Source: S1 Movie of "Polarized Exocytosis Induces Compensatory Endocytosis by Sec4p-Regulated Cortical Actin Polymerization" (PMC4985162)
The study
The authors use live imaging and biochemistry in Saccharomyces cerevisiae to ask whether Sec4p, a Rab GTPase that travels on exocytic vesicles to the plasma membrane, has any connection with endocytosis at cortical actin patches.

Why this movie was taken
It demonstrates the photobleaching method. GFP-Sec4p in buds is normally too crowded to follow single particles, so the bud is bleached with a 405 nm laser during filming. Two representative wild-type cells (BY4741) are shown, left and right, each a mother with its bud. Green: GFP-Sec4p. Red: Abp1p-RFP, a marker of cortical actin patches. The large white circle is the bleached region (bud); asterisks mark the laser burst; coloured arrowheads are the authors' annotations. Spinning-disc confocal. Total acquisition 90 s, edited, played at 5 frames/s; 3 frames during bleaching are left out. Frame interval and scale are not stated for this movie.

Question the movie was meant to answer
After the bud is bleached, can individual GFP-Sec4p particles be followed at the cell cortex, and where and when do they appear relative to Abp1p-RFP?

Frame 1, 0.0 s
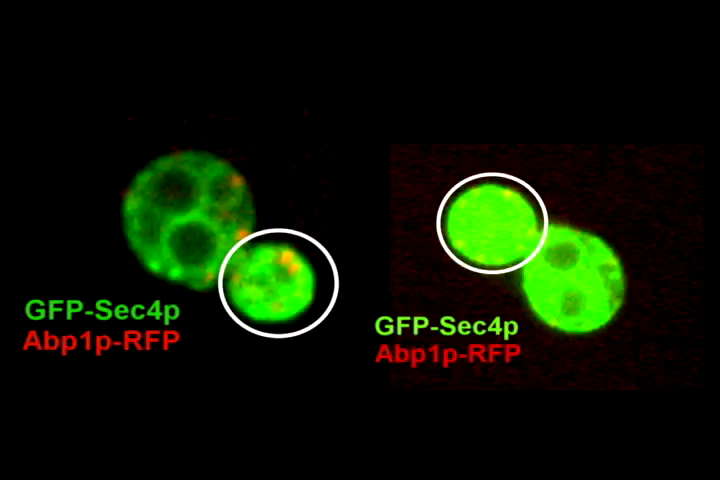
Each of these two yeast cells is feeding membrane and wall material into its bud. From other work, Sec4p in its GTP form rides post-Golgi vesicles that Myo2p hauls along actin cables into the bud, where it recruits the exocyst to tether them to the plasma membrane. After fusion, GTP hydrolysis and GDI return Sec4p to the cytosol for reuse. Endocytosis runs alongside: Abp1p joins cortical patches late, when branched actin is driving the coated membrane inward.

Before the bleach, Sec4p is strongly polarised in the cell with the dimmer mother, whose bud is packed with GFP-Sec4p while the mother holds a weak cytosolic haze and a few cortical puncta. The round dark areas that exclude Sec4p there are probably vacuoles or the nucleus. In the other cell the signal is near display saturation, so the bud looks uniform and the mother-bud difference is compressed. Abp1p patches lie mostly in the buds, with a few in the dimmer mother, including one by the neck, as expected for endocytosis concentrated near growth sites.

Where Abp1p and Sec4p overlap now, crowding alone could explain it. Bleaching the bud should remove that background, so that Sec4p particles arriving from the unbleached mother, or recruited at the cortex, can be timed against Abp1p.

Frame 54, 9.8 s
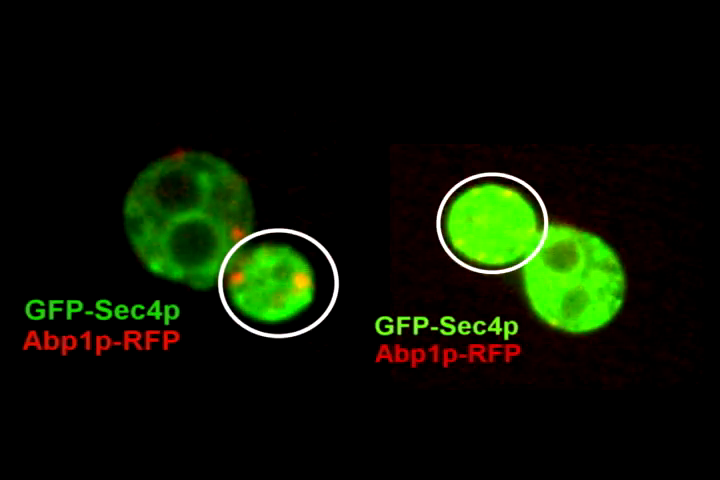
Endocytic patches are turning over in the cell with the dimmer mother while its bud is still packed with Sec4p, so the bleach has not yet taken effect. Abp1p fades from the pair of patches at the bud's upper cortex by about 6.5 s. It builds up steadily at a patch on the bud side of the neck and strengthens at one on the bud's far flank. In the mother, an older cortical patch dims, a new one appears at the pole away from the bud, and the neck patch peaks and then weakens. From other work, Abp1p accumulates during the actin-driven pull inward and leaves as actin disassembles after scission, typically within 10 to 20 s, which fits what is seen here.

Sec4p puncta at the mother's lower cortex stay almost in place, so they are probably docked rather than riding cables. In the bud, Sec4p cannot be assigned to any one patch. The brighter cell shows no clear change.

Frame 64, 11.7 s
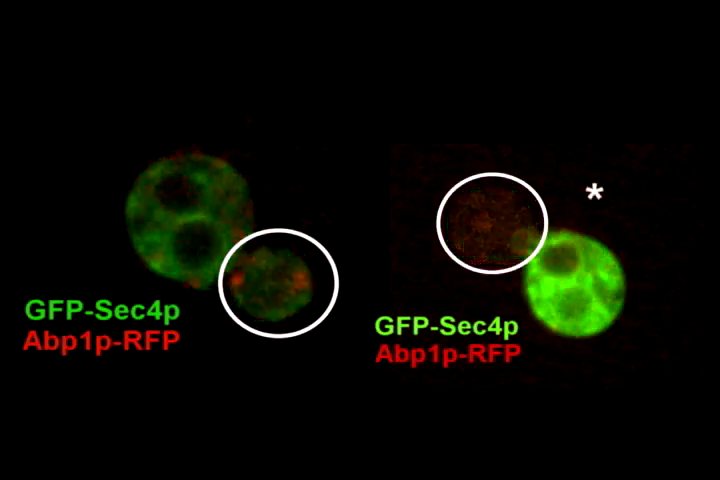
The laser has destroyed most of the GFP fluorescence in both buds. The Sec4p protein itself presumably remains, now dark, so this loss is not release from membranes or degradation. In the brighter cell the bud falls from saturated to nearly black within two successive images; frames taken during the pulse are left out, so the speed of the loss cannot be read. Its mother stays bright, and its dark round compartments now stand out. A faint rounded patch of Sec4p signal remains just inside the bud at the neck. It could be Sec4p entering from the mother or incomplete bleaching there, and one time point cannot separate these.

The other bud loses more than four fifths of its Sec4p signal, although no asterisk marks it yet. Its mother loses nearly half, far more than its slow fading before the pulse. Stray laser light, or exchange of cytosolic Sec4p through the neck with the bleached bud, could explain this.

In that bud the Abp1p patches by the neck and on the far flank remain, dimmer but in place, so the actin patches outlast the start of the bleach. In the brighter cell's bud, Abp1p is faint and diffuse; RFP may have been partly bleached. No distinct Sec4p particle has appeared at either bud cortex.

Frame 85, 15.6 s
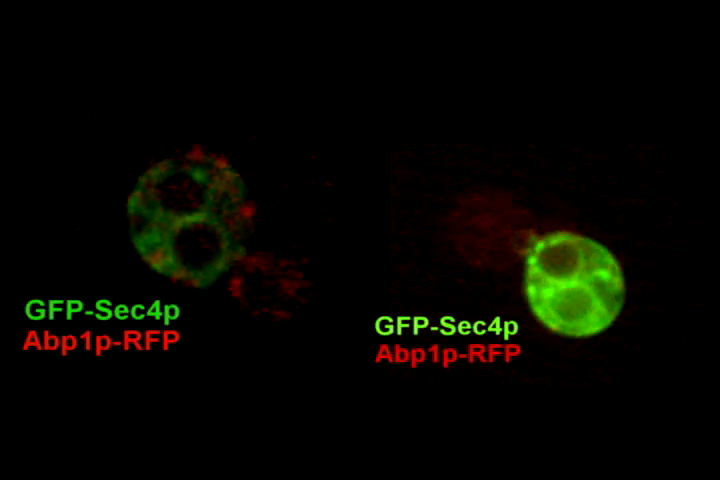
The bleach is now complete in the bud of the dimmer cell, which has no visible GFP-Sec4p from 13.0 s onward.

Endocytosis appears to survive the pulse. Abp1p drops in this bud but stays at the patch beside the neck, which regains some brightness by 15.6 s. Unbleached Abp1p may be joining patches whose actin network keeps turning over. In the mother, Abp1p builds up at a cortical patch near the neck and at the opposite pole, so new patches are probably assembling there.

In the brighter cell, the rounded Sec4p signal just inside the bud weakens as the pulse ends, then holds steady from about 13 s with a darker centre, and does not spread into the bud. Cytosolic Sec4p flowing in would be expected to spread, so this is more likely a confined, incompletely bleached pool, perhaps on membrane around an organelle at the neck. The mother's Sec4p haze thins, perhaps as cytosolic Sec4p exchanges with the dark bud or bleaches during imaging, and puncta stand out at its neck-facing cortex. These could be vesicles heading for the bud, but none visibly crosses. Neither bud cortex yet shows a Sec4p particle.

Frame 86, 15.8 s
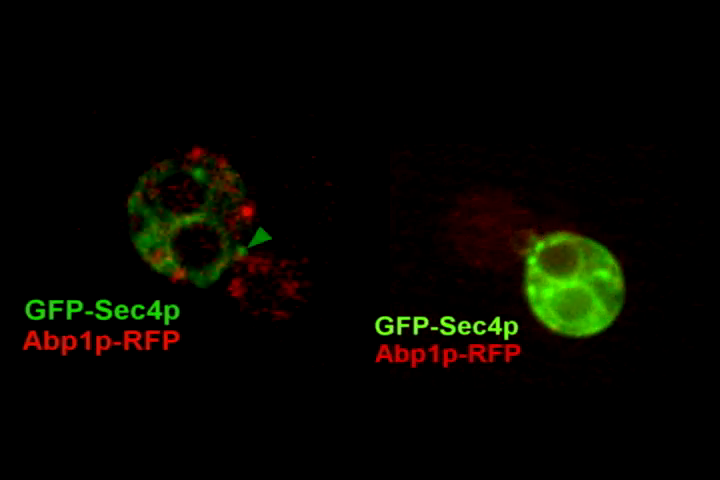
A single GFP-Sec4p particle now stands out in the dimmer cell, at the mother's edge of the neck, where only a faint haze lay one frame earlier. The authors mark it with an arrowhead. It is probably a secretory vesicle, or a small cluster of them, that carries unbleached Sec4p and is approaching the bud. From other work, Myo2p carries such vesicles through the neck along actin cables, but one frame shows no direction, so a particle docked at the neck cortex is also possible.

The particle can be seen because the bud beyond it is dark. It has not yet entered the bud, and only weak Abp1p lies beside it, with no distinct patch at the same spot. The Abp1p patch on the mother's neck-side flank brightens, but other puncta sharpen in the same frame, so little of this can be credited to actin assembly. The brighter cell is unchanged.

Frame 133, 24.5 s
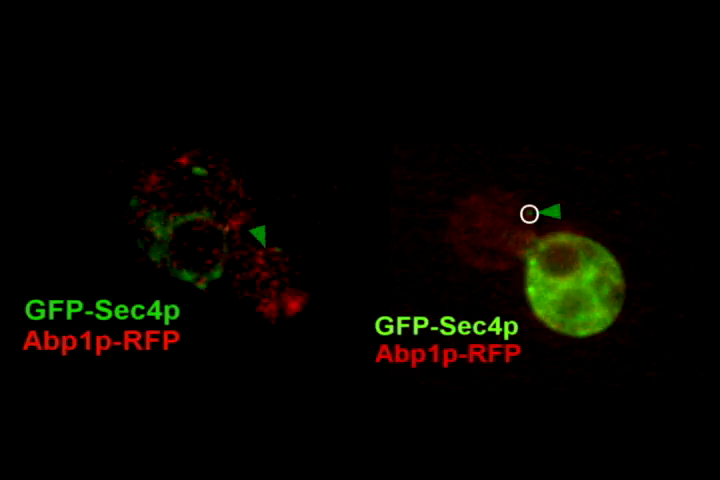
The particle at the neck in the dimmer cell has now moved into the dark bud, which favours delivery from the mother over docking at the neck. It lies just inside the bud by 18.7 s, stretched as if moving during the exposure, and is compact at the bud's neck-side cortex by 21.5 s. This is probably Myo2p-driven transport ending in tethering. By 24.5 s it is much dimmer, and the only Sec4p left is a faint speck slightly farther along the cortex. The particle may have slid along the membrane while losing Sec4p or leaving the focal plane; fusion, with a second particle at the new position, is also possible. No distinct Abp1p patch forms beside it. Elsewhere endocytosis continues: Abp1p leaves the mother's neck-side patch after about 22 s and builds up at the bud's far end.

In the brighter cell, a Sec4p speck shows inside the bud close to the neck from about 17 s, is clearest at 18.2 to 18.7 s and is gone by 20.6 s. In that image a barely visible speck appears at the bud cortex, farther from the neck, where the authors circle it. The first may have been a vesicle entering from the mother, but with a single image between them nothing shows that the two are the same particle.

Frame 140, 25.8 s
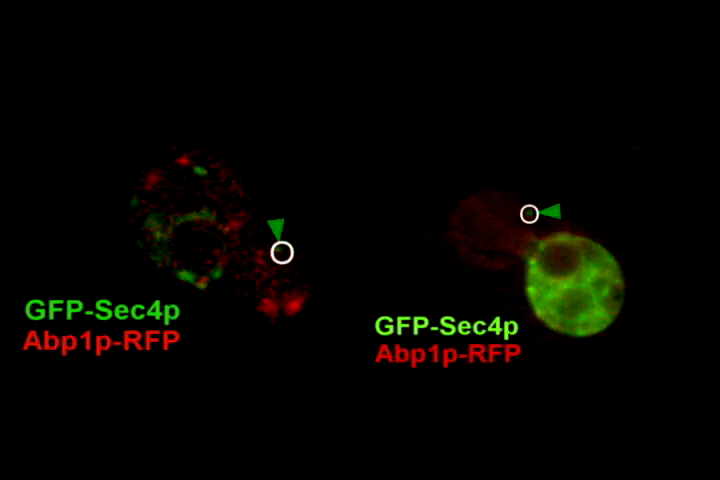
The Sec4p particle on the dimmer cell's bud has probably settled on the bud surface. The faint speck that lay a short way along the bud's upper cortex at 24.5 s is still in the same place at 25.8 s, where the authors now circle it. A particle that stays put after moving is what exocyst tethering would produce, although a second particle newly arriving or recruited at that spot cannot be excluded.

No distinct Abp1p patch coincides with the speck, so if an endocytic site is present there, it has not visibly reached its actin phase. The bud's Abp1p patches remain clustered at its far end, well away from the speck.

In the brighter cell, the circled Sec4p speck remains faint and in place, also without an Abp1p patch.

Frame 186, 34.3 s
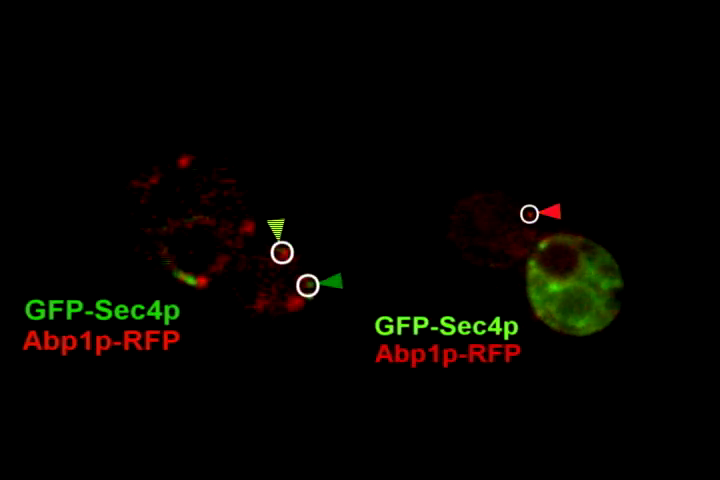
Endocytic actin now assembles where Sec4p was already waiting. In the brighter cell, the Sec4p speck holds its place at the bud cortex for about 10 s, Abp1p becomes clear at or just beside it by 31.5 s, and Sec4p brightens in the same image. By 34.3 s Sec4p has fallen by more than half and Abp1p dominates. The mother keeps most of its Sec4p signal over these few seconds, so general bleaching is unlikely to explain the loss. Sec4p may be at the endocytic site before the actin phase and leave during it, perhaps by GTP hydrolysis and GDI extraction. A vesicle that docked next to a patch and then fused would look similar at this resolution, although single yeast vesicles are reported to stay tethered for only about 5 s (PMC9671497).

The dimmer cell's upper-cortex speck begins the same sequence: it persists alone until about 31 s, then Abp1p builds up there through 34.3 s, alongside weakening Sec4p. A second Sec4p speck appears on that bud's flank at about 29 s, with no visible track from the neck, so cortical recruitment is as possible as delivery. It has no distinct Abp1p patch of its own yet.

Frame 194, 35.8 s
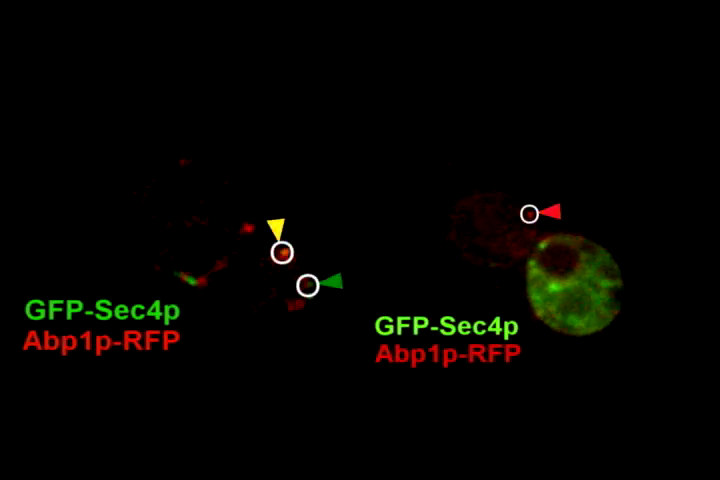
Sec4p and endocytic actin now share one site on the dimmer cell's bud. At the upper-cortex speck, Abp1p had built up beside weak Sec4p; by 35.8 s the two signals largely merge and brighten together, without visible movement of the spot. Abp1p elsewhere in this cell dims at the same moment, a near-uniform drop that looks more like focus or display than patch disassembly, so the local gain stands out against it.

Sec4p is therefore still present during the actin phase here, rather than leaving as Abp1p arrives. With the bud background bleached, crowding is an unlikely cause of the overlap. Sec4p may be held on the endocytic membrane or coat, though a vesicle tethered within the resolution limit remains possible. At the mother's lower cortex, by contrast, Sec4p and Abp1p stay side by side.

The flank speck keeps faint Sec4p without a clear Abp1p patch. The brighter cell is essentially unchanged, its marked site still showing only faint Abp1p.

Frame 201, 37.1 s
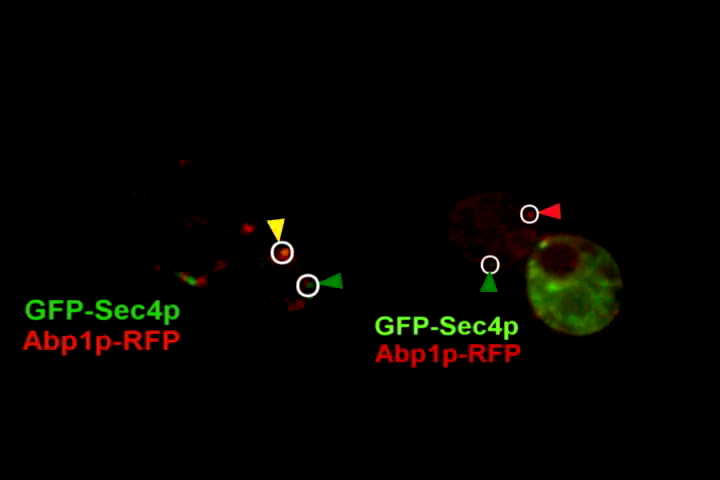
A second Sec4p site can now be made out at the brighter cell's bud cortex, on the side opposite the first. The Sec4p speck is extremely faint and was already there from about 35 s, so the authors' new circle marks it rather than its arrival. No distinct Abp1p patch lies with it, while the first site still shows Abp1p with almost no Sec4p. The two sites may be at different stages of the same sequence, Sec4p first and endocytic actin later, but the new one has yet to show this. Its Sec4p could be on a tethered vesicle or recruited to the cortex from the cytosol, and no track from the neck tells these apart.

Nothing else clearly changes in either cell. Each image in this movie stands for roughly 1.3 to 1.4 s, and both cells still show the image that arrived at about 36 s. The stillness of the mother's Sec4p puncta here is therefore the sampling interval and says nothing about how mobile they are.

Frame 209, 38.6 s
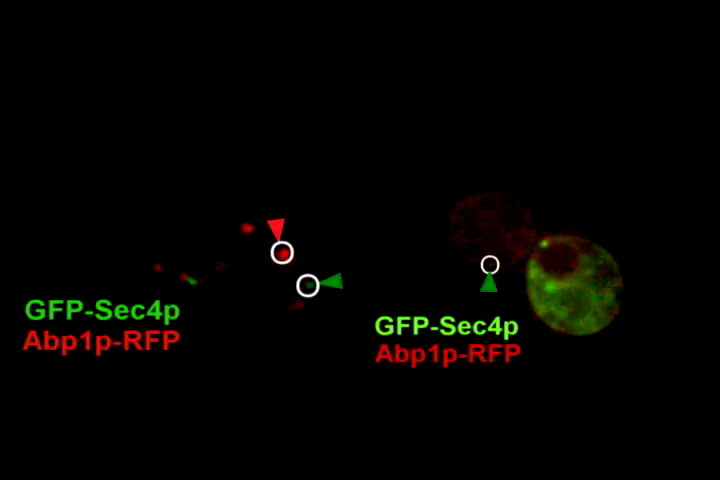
Sec4p leaves the upper-cortex site on the dimmer cell's bud while its endocytic actin is still assembled. The merged signal loses Sec4p by 37.3 s, and a bright Abp1p patch remains in the same place through 38.6 s. The flank speck keeps its Sec4p, so bleaching or a focus shift is unlikely to explain all of the loss, although Sec4p at the mother's lower cortex also weakens. This completes the order Sec4p alone, both together, then Abp1p alone. Sec4p may be extracted from the endocytic membrane by GDI after GTP hydrolysis, but fusion of a vesicle tethered beside the patch could also disperse it.

In the brighter cell, the first site goes one step further: its weak Abp1p is gone at 38.6 s, as expected if actin disassembles after scission, which is not itself visible here. The second site and the dimmer bud's flank speck still hold Sec4p without a distinct Abp1p patch, so neither has visibly reached its actin phase.

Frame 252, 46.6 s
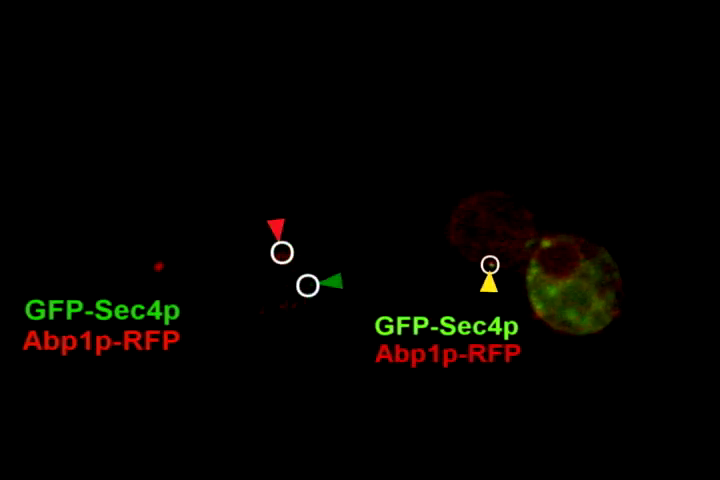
Endocytic actin now assembles at the brighter cell's second Sec4p site. The faint Sec4p speck waits at the bud cortex without Abp1p through 44.0 s. Abp1p then appears on it by 45.3 s, Sec4p more than doubles in brightness in the same image, and both remain at 46.6 s. This site has thus repeated the Sec4p-first order and reached the overlap stage, after a wait of about 10 s. The joint rise suggests that more Sec4p gathers as actin begins to assemble, though a small focus change could brighten both. A docked vesicle beside the patch remains possible.

Sec4p also appears at that cell's neck: a speck on the bud side at about 41 to 43 s, then a broader one beside the bright mother punctum that stays there through 46.6 s. These are probably vesicles at the neck, but none moves on into the bud.

In the dimmer cell, Abp1p fades from the upper-cortex site between 42.7 and 46.6 s, as expected for actin disassembly. The flank Sec4p drops to a weak trace, and the paired signals at the mother's lower cortex fade too, so focus or bleaching may contribute, although the mother's far-pole patch persists. The flank site still has no distinct Abp1p patch.

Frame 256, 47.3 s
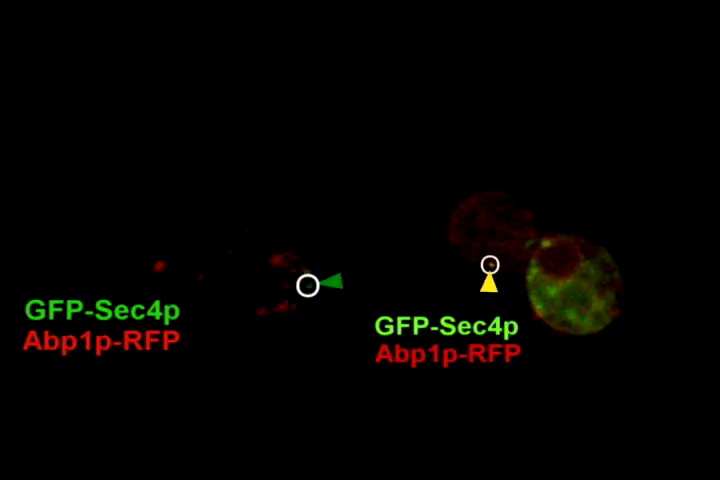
The dimmer cell's bud still holds Sec4p at its flank site, where the weak trace of 46.6 s sharpens into a faint speck at 47.3 s. It has no distinct Abp1p patch on it, though faint Abp1p lies close by, so this site has not visibly reached its actin phase.

Abp1p brightens along the bud's opposite cortex between two consecutive images. Several patches there are unlikely to assemble actin in step within 1.4 s, so a change of focus is more probable, although the mother's far-pole patch barely changes. Near the upper-cortex site an Abp1p patch comes into view just bud-ward of where Sec4p sat, but the marker ring that covered this spot is removed in the same image. Inside the site itself Abp1p stays as weak as before. Actin disassembly therefore remains the likely reading there, and the patch beside it could be a neighbour or the same patch having moved inward.

The brighter cell is unchanged, with Sec4p and Abp1p still together at its second site.

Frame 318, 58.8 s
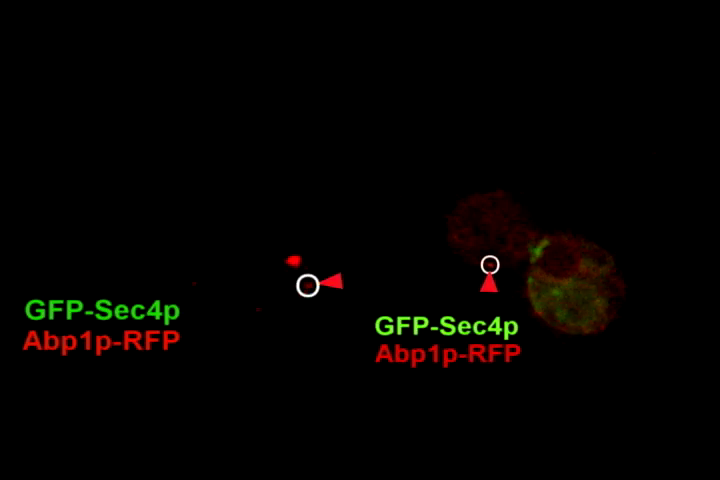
Sec4p at the dimmer cell's flank site now runs through the full order: Sec4p alone, then overlap with endocytic actin, then Abp1p alone. The Sec4p speck waits in place and strengthens by 53.1 s, as Abp1p comes up beside it. The two signals merge by 54.9 s, Abp1p gains on Sec4p by 57.0 s, and only weak Abp1p remains at 58.8 s. A neighbouring Abp1p patch brightens throughout, so focus loss alone is unlikely to explain the loss of Sec4p. That repeat favours Sec4p being recruited before actin and released during the actin phase, perhaps by GDI. A vesicle fusing beside the patch remains possible, and some Abp1p may belong to an adjoining patch.

In the brighter cell, the second site also shifts from overlap to faint Abp1p alone, but the mother's Sec4p haze dims too, so bleaching may contribute. Sec4p nevertheless gathers into an elongated cluster at that mother's neck-facing cortex, probably vesicles collecting near the neck; none visibly crosses.

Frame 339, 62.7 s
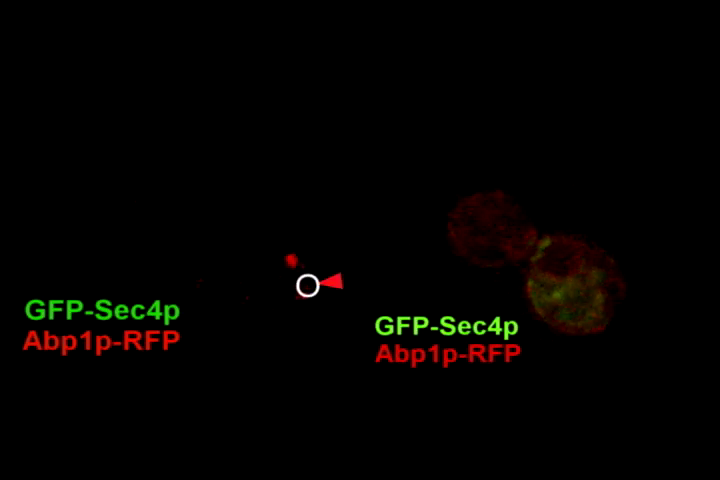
Endocytic actin has left both tracked positions, so each ends Sec4p first and Abp1p last. At the brighter cell's second site, Abp1p holds until 61.4 s and is lost by 62.0 s, about 17 s after it appeared, while the bud's diffuse Abp1p changes little. At the dimmer cell's flank site, Abp1p drops by 62.0 s and at the same moment appears at the lower edge of the marker ring, nearer the bud interior. The patch may have moved inward, as actin-coated vesicles do after scission in other work, or a neighbouring patch may be assembling as this one disassembles; the ring hides the ground between them. The prominent neighbouring patch dims and shifts slightly but persists. No Sec4p returns to either site.

The brighter mother's Sec4p cluster at the neck-facing cortex changes little until about 61 s, then thins, most at the end nearest its lower flank, while Sec4p puncta deeper in the mother remain. Vesicles may be leaving or fusing there, but none visibly enters the bud, and bleaching may contribute.

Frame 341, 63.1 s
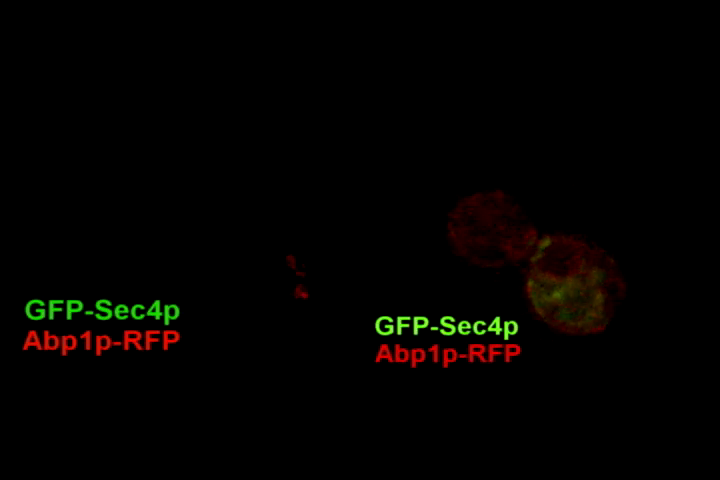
The dimmer cell's bud is taking down one endocytic actin patch. Abp1p in the prominent patch beside the tracked flank site falls to about a quarter between one image and the next, leaving a weak, elongated remnant. That is fast for disassembly of a single patch within roughly 1.4 s, so a focus shift could contribute, but the neighbouring patch near the flank site does not fall as steeply, which argues against a uniform dimming.

That second patch is now visible in full because the marker ring over the flank site has gone. The part of it that was already exposed has not brightened, so this is not evidence of new actin assembly. It sits slightly inward of where Sec4p was, and could be residual Abp1p from the same site or a neighbour. No Sec4p is visible with it, so it does not show the Sec4p-first order. The brighter cell is essentially unchanged.

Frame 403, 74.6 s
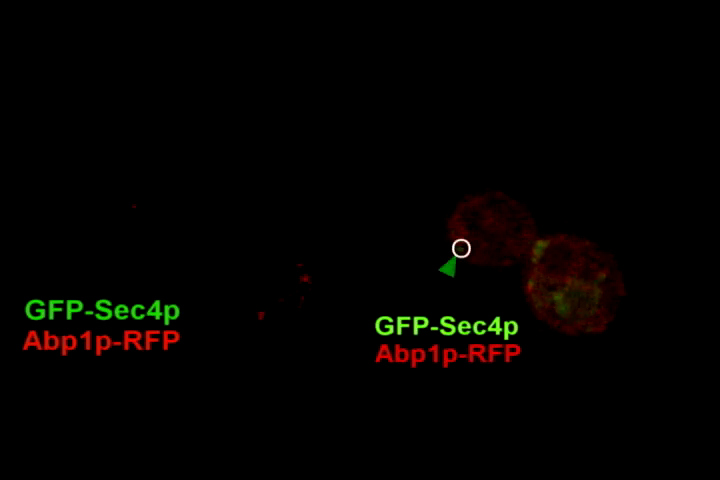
The brighter cell's bud gains a third Sec4p site, this time at the cortex well away from the neck. Sec4p is barely detectable when the authors circle the site at 68.2 s, then strengthens gradually as a faint speck that holds its place through 74.6 s. No distinct Abp1p patch lies with it, so it matches the Sec4p-first stage of the earlier sites. The slow gain looks more like gradual accumulation than the arrival of one vesicle, but it is very faint, and unseen vesicle delivery remains possible.

That mother's Sec4p at the neck-facing cortex thins, then regathers into a brighter, compact cluster by 74.6 s while its haze fades. Vesicles are probably still being supplied there. On its flank, Abp1p rises slowly beside an existing Sec4p punctum from about 67 s and holds, while the Sec4p there begins to weaken by 74 s.

In the dimmer cell's bud, clustered Abp1p brightens by 64.9 s and has nearly vanished by 70.7 s, before other spots appear. This fits endocytic actin turnover, though focus may contribute.

